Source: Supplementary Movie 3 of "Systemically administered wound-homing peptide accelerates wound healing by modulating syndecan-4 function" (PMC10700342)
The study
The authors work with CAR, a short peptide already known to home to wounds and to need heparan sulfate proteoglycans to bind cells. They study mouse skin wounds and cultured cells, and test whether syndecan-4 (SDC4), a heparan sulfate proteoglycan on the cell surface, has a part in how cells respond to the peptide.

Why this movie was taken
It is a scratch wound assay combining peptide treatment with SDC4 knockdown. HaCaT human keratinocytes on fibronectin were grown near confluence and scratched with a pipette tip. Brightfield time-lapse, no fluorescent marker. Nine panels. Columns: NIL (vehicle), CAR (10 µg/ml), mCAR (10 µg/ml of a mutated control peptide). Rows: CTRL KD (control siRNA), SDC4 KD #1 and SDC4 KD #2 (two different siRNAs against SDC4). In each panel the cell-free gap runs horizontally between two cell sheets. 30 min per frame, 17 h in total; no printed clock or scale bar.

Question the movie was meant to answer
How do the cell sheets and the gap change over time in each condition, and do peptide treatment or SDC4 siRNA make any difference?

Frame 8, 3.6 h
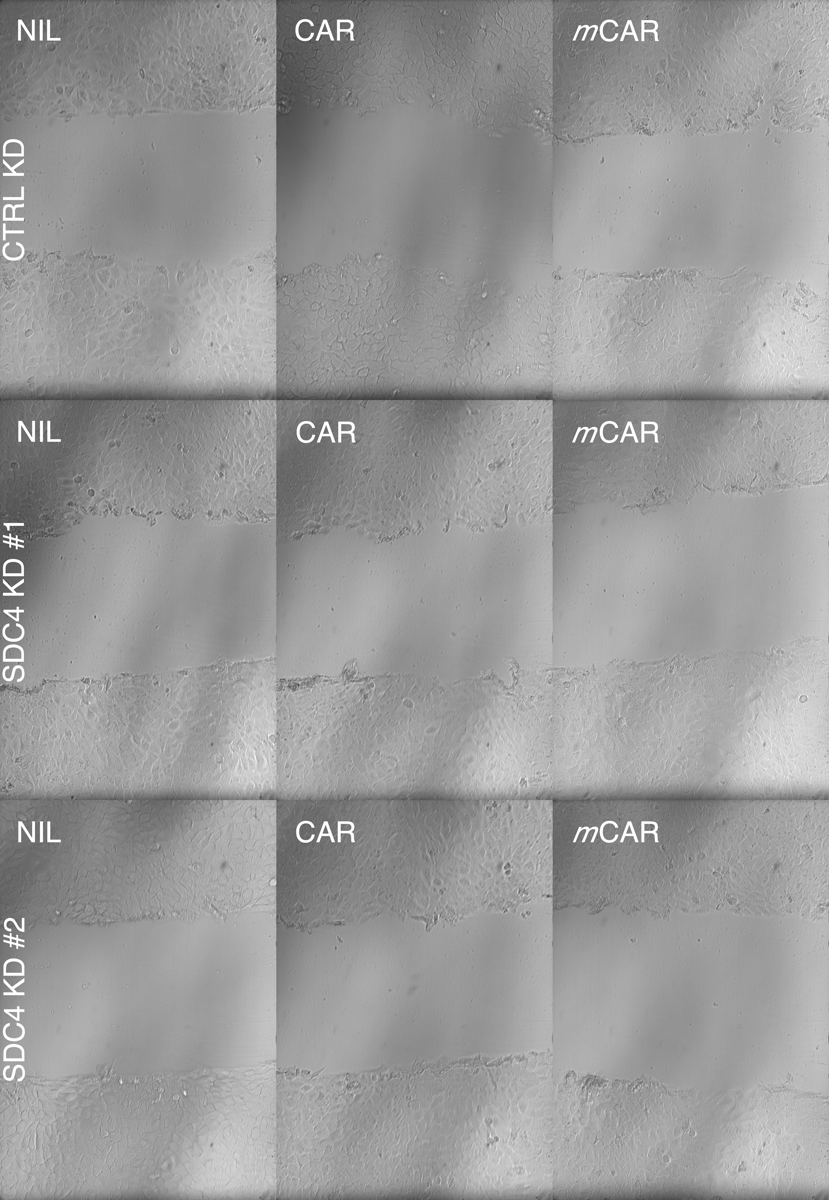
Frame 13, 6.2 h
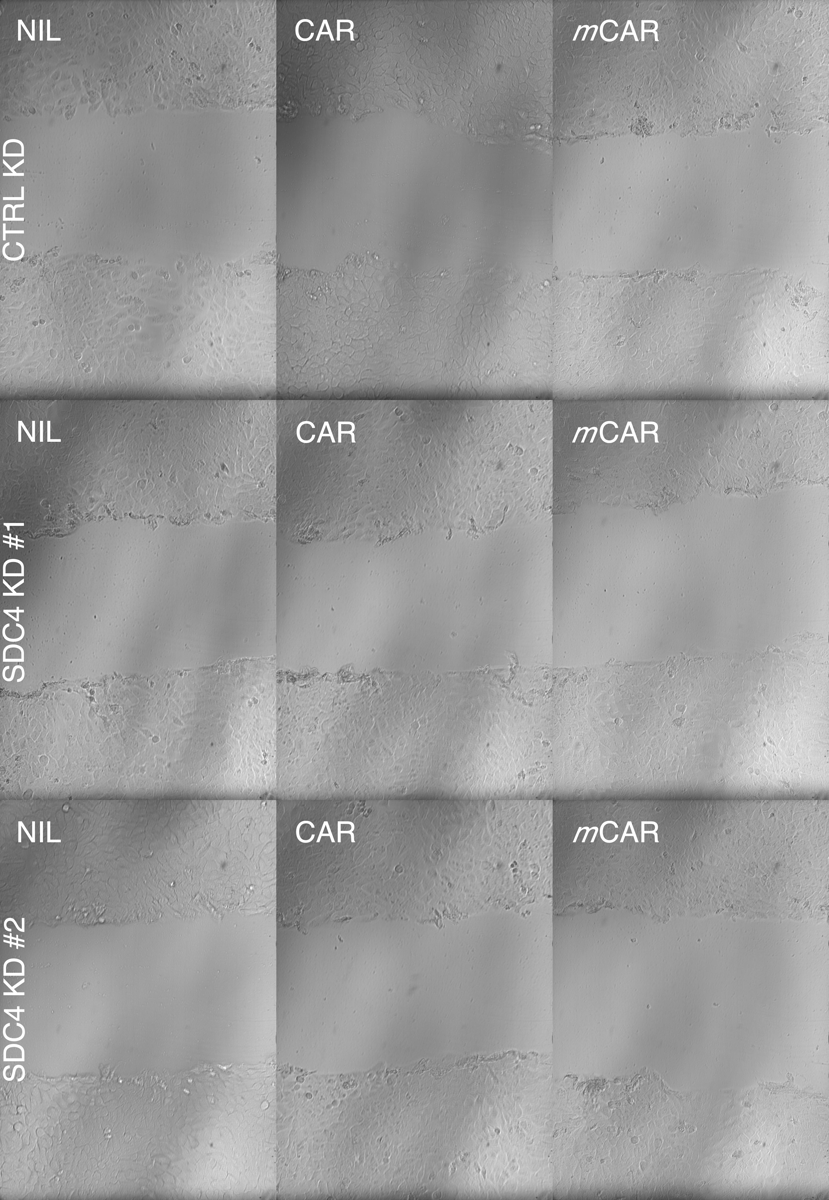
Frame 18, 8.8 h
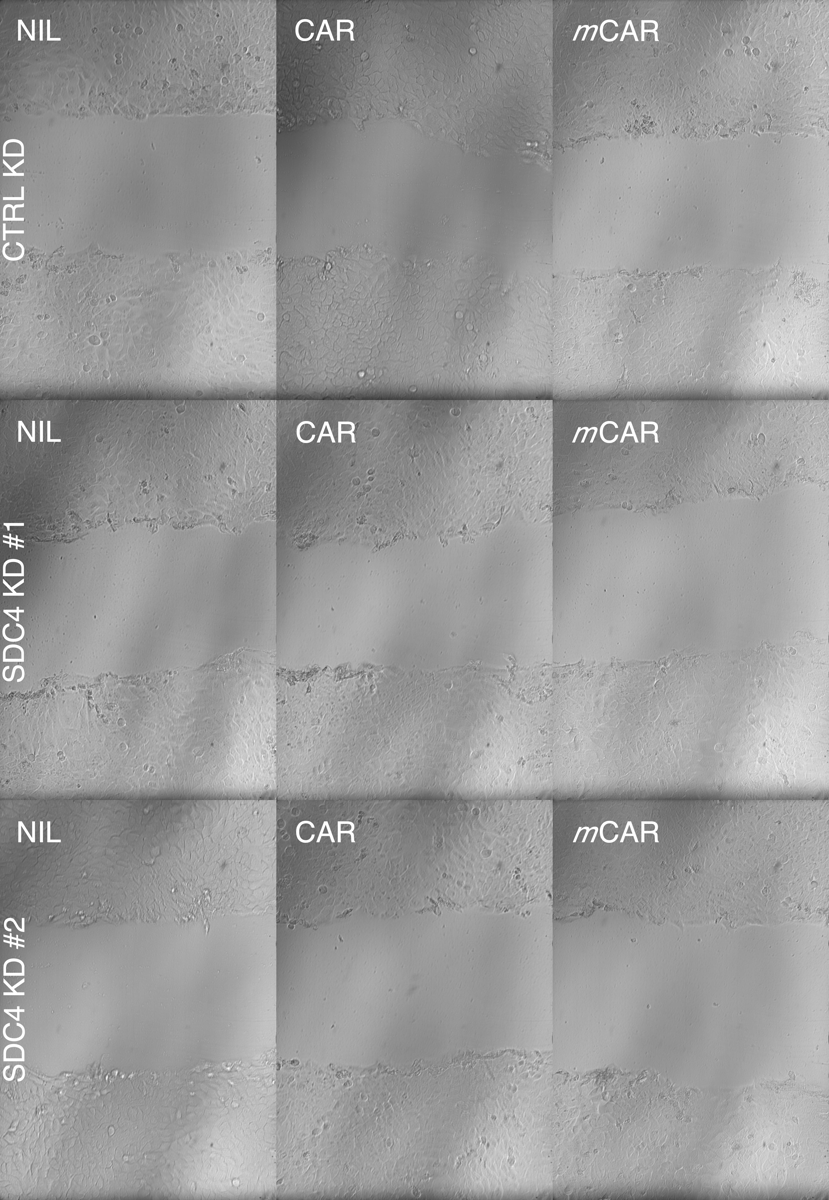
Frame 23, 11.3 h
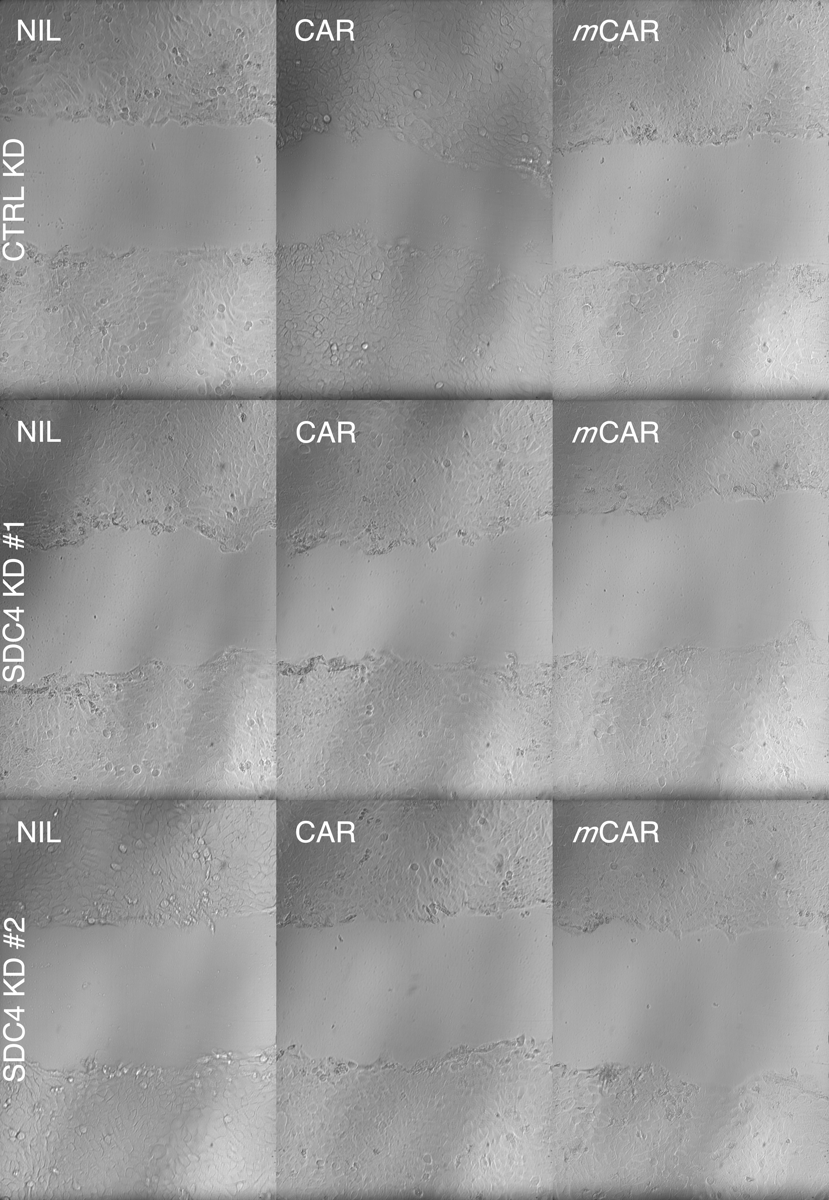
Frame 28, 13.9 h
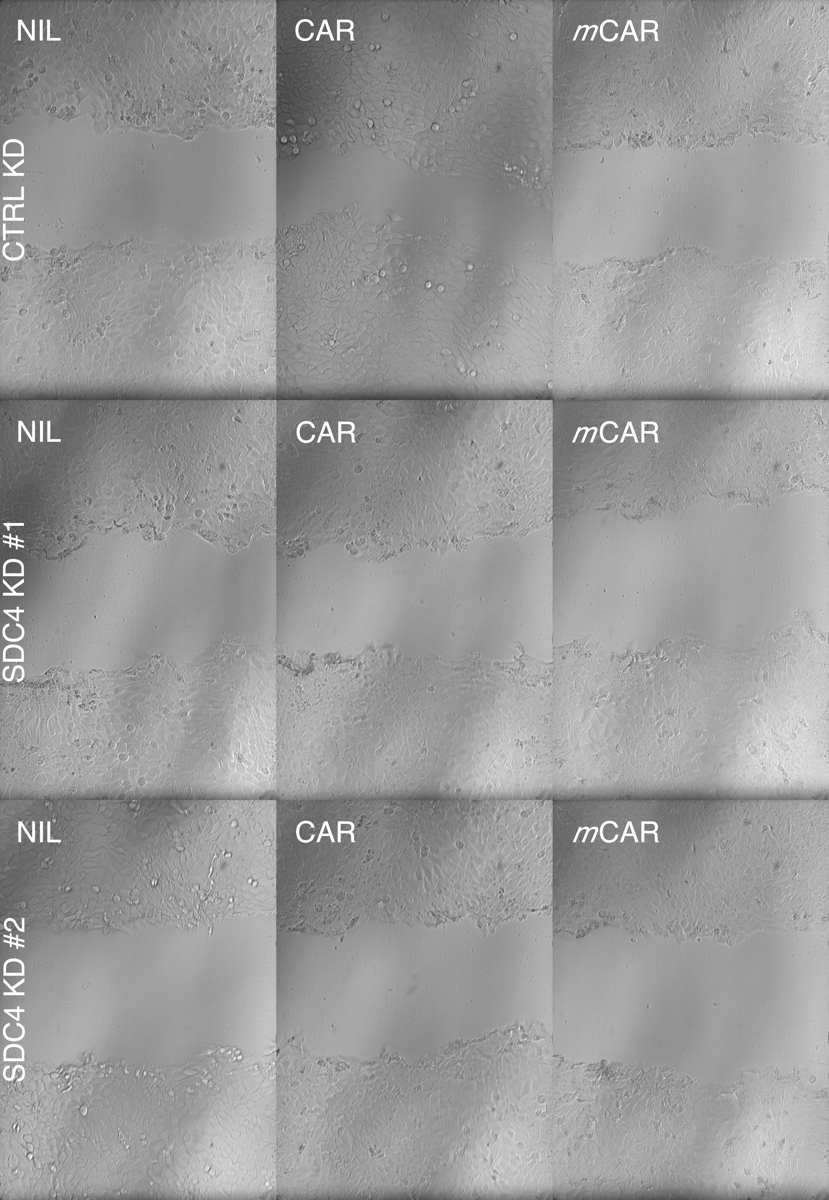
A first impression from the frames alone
CAR produces a delayed, sustained acceleration instead of an earlier start. Seen: control sheets given CAR barely move for about 1.5 h, only catch up by 3.6 h, then keep gaining. About 71% of the gap is left at 8.8 h, 54% at 11.3 h, 35% at 13.9 h and 15% at 17.0 h. The other panels creep early, slow down and end with more than half the gap open. Established: CAR needs heparan sulfate to bind cells, and in other cells syndecan-4 helps integrins control Rac1 and adhesion turnover. Inference: immediate activation of protrusion by peptide binding should show within the first frames. The lag points to a slower step, such as receptor or integrin trafficking, matrix remodelling, new gene expression or loss of a brake that stops vehicle sheets. Both SDC4 siRNAs remove most of the late phase but leave the early creep, so the two phases may have different requirements. With one well, late starting could be a well effect.

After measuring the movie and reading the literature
Peptide-treated skin cell sheets start slowly, then surge
In this movie a skin cell sheet given the CAR peptide lags for its first 1.5 hours and then closes the scratch about two to three times faster than the other sheets, a two-stage response that the source paper already reports; the late surge repeats in other movies, the early lag only sometimes.

The question was whether keratinocyte sheets given CAR begin slowly and then accelerate, and whether that reveals something new about the peptide.

In this movie they do, in one field. The CTRL KD CAR sheet lost 2.7% of its gap in 1.5 h, against 8-9% in its vehicle and mCAR neighbours, then sped up at both margins from about 3 to 11 px/h and ended with 13% open. The other eight ended with 54-73% open. Tissue displacement agrees: slower than 8 of 8 panels in the first 1.5 h, faster than 8 of 8 at the end. The reader's percentages hold. The other panels, however, stall at 3.5-6 h and restart, rather than simply slowing.

The early part is the weaker part. Over the first 5 h as a whole, this CAR gap did not close more slowly than vehicle. In Movie S1 the CAR sheet started faster than controls, lagged at the edge from about 1.5 to 6 h, then surged. In S5 it started slightly slowly but was ahead over 5 h, and held its speed rather than accelerating. The image of this panel was also softer at first. The late gain is robust: 3 of 3 scratch movies, lost with ARF6 siRNA in S5, and clear in the authors' late tracks.

The paper already says this. It reports, citing this movie, 'an initial inhibition of migration followed by a surge in cell motility', both dependent on SDC4, and plots early and late speed in Figure 7b and 7c. Its own data are mixed on the early part: marginal in Figure 3d, and absent in the CYTH2 experiment of Figure 8j. Figure S7 shows only whole-movie averages.

Mechanism is not visible in brightfield. The authors propose SDC4-controlled ARF6 and receptor trafficking, with ARF6 activity dipping at 10 min and more than doubling by 120 min, building on PMC3605578. The reader's trafficking guess is close to that. That it sets an hours-long delay is inference; gene expression and matrix changes were not tested here.

The reader's claim that the two phases have different requirements is not supported. SDC4-depleted CAR sheets creep early at about the vehicle rate (2 of 2 panels), so knockdown removes the lag as well as the surge.

Verdict: confirmed in this field and already in the source paper. What remains is only that the length and presence of the early lag differ between experiments. Low interest.

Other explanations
1. Well, scratch or focus effect causes the early lag of this field. For: one field; softer initial image; lag absent in S1, weak in S5; absent in Fig. 8j. Against: Fig. 7b and 7f show it in 40-60 cells per condition, one of four experiments each. About 0.4 for the exact 1.5-h lag; under 0.05 for the late surge.

2. Controls slow down and CAR merely keeps going. For: S5 CAR edge 19, 15, 14, 9.5, 9 px/h after 1.5 h while controls fall below 2. Against: real acceleration here (2.9 to 11) and in S1 (7.4 to 32). Likely part of the effect; 0.3 as the main description across movies.

3. New gene expression or matrix remodelling. Not tested in the movies or in the passages I read. About 0.25 as contributor.

4. Proliferation. For: more round bright cells late in CAR by eye, not counted. Against: tracked cells themselves move faster; Ki67 unchanged in vivo, though not measured in these cultures in the passages read. About 0.05.

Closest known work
PMC10700342 (source; opened: passages, Figs 3, 6, 7, 8, S7): nearest. Same movie, same early-lag/late-surge result, same SDC4 dependence. Left as extra: only the continuous edge curve and the finding that the early lag varies between movies.

PMC3605578 (Morgan 2013; passages opened): SDC4 phosphorylation controls Arf6 and α5β1/αVβ3 recycling and alters fibroblast migration. Same pathway; no CAR, keratinocytes or delayed surge in the passages read.

PMC3202633 (SDC4 hair trigger; search abstract only): SDC4 engagement triggers α5β1 endocytosis. Related fast step; different ligand.

PMC5404316 (poly I:C, HaCaT, IL-8; passages opened): a secreted-factor route to faster HaCaT sheets; no early suppression in the passages read.

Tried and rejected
Stage drift: rejected, at most 0.3 px. Threshold choice: CTRL KD CAR stable; CTRL NIL and some others unreliable at 0.6. A universal 1.5-h lag: rejected. S1 CAR edge was faster than controls in 0-1.5 h (13.5 against 8.5-9.5 px/h) and so were its cells (5.7 against 4.1-4.5); S1 CAR was slower only in 1.5-6 h at the edge. In S5, cells were slower in 0-1.5 h (4.7 against 5.8-7.7) but faster over 0-5 h (8.3 against 6.0-7.2), although the paper's Fig. 7f reports suppression over 0-5 h. 'Different requirements for the two phases': not supported. S5 masks are noisy in dark corners, so only broad trends used. Block displacement measures tissue, not tracked cells. Round cells were not counted. Replicate wells, washout, inhibitors and Rac1 or paxillin imaging cannot be tested from these files.

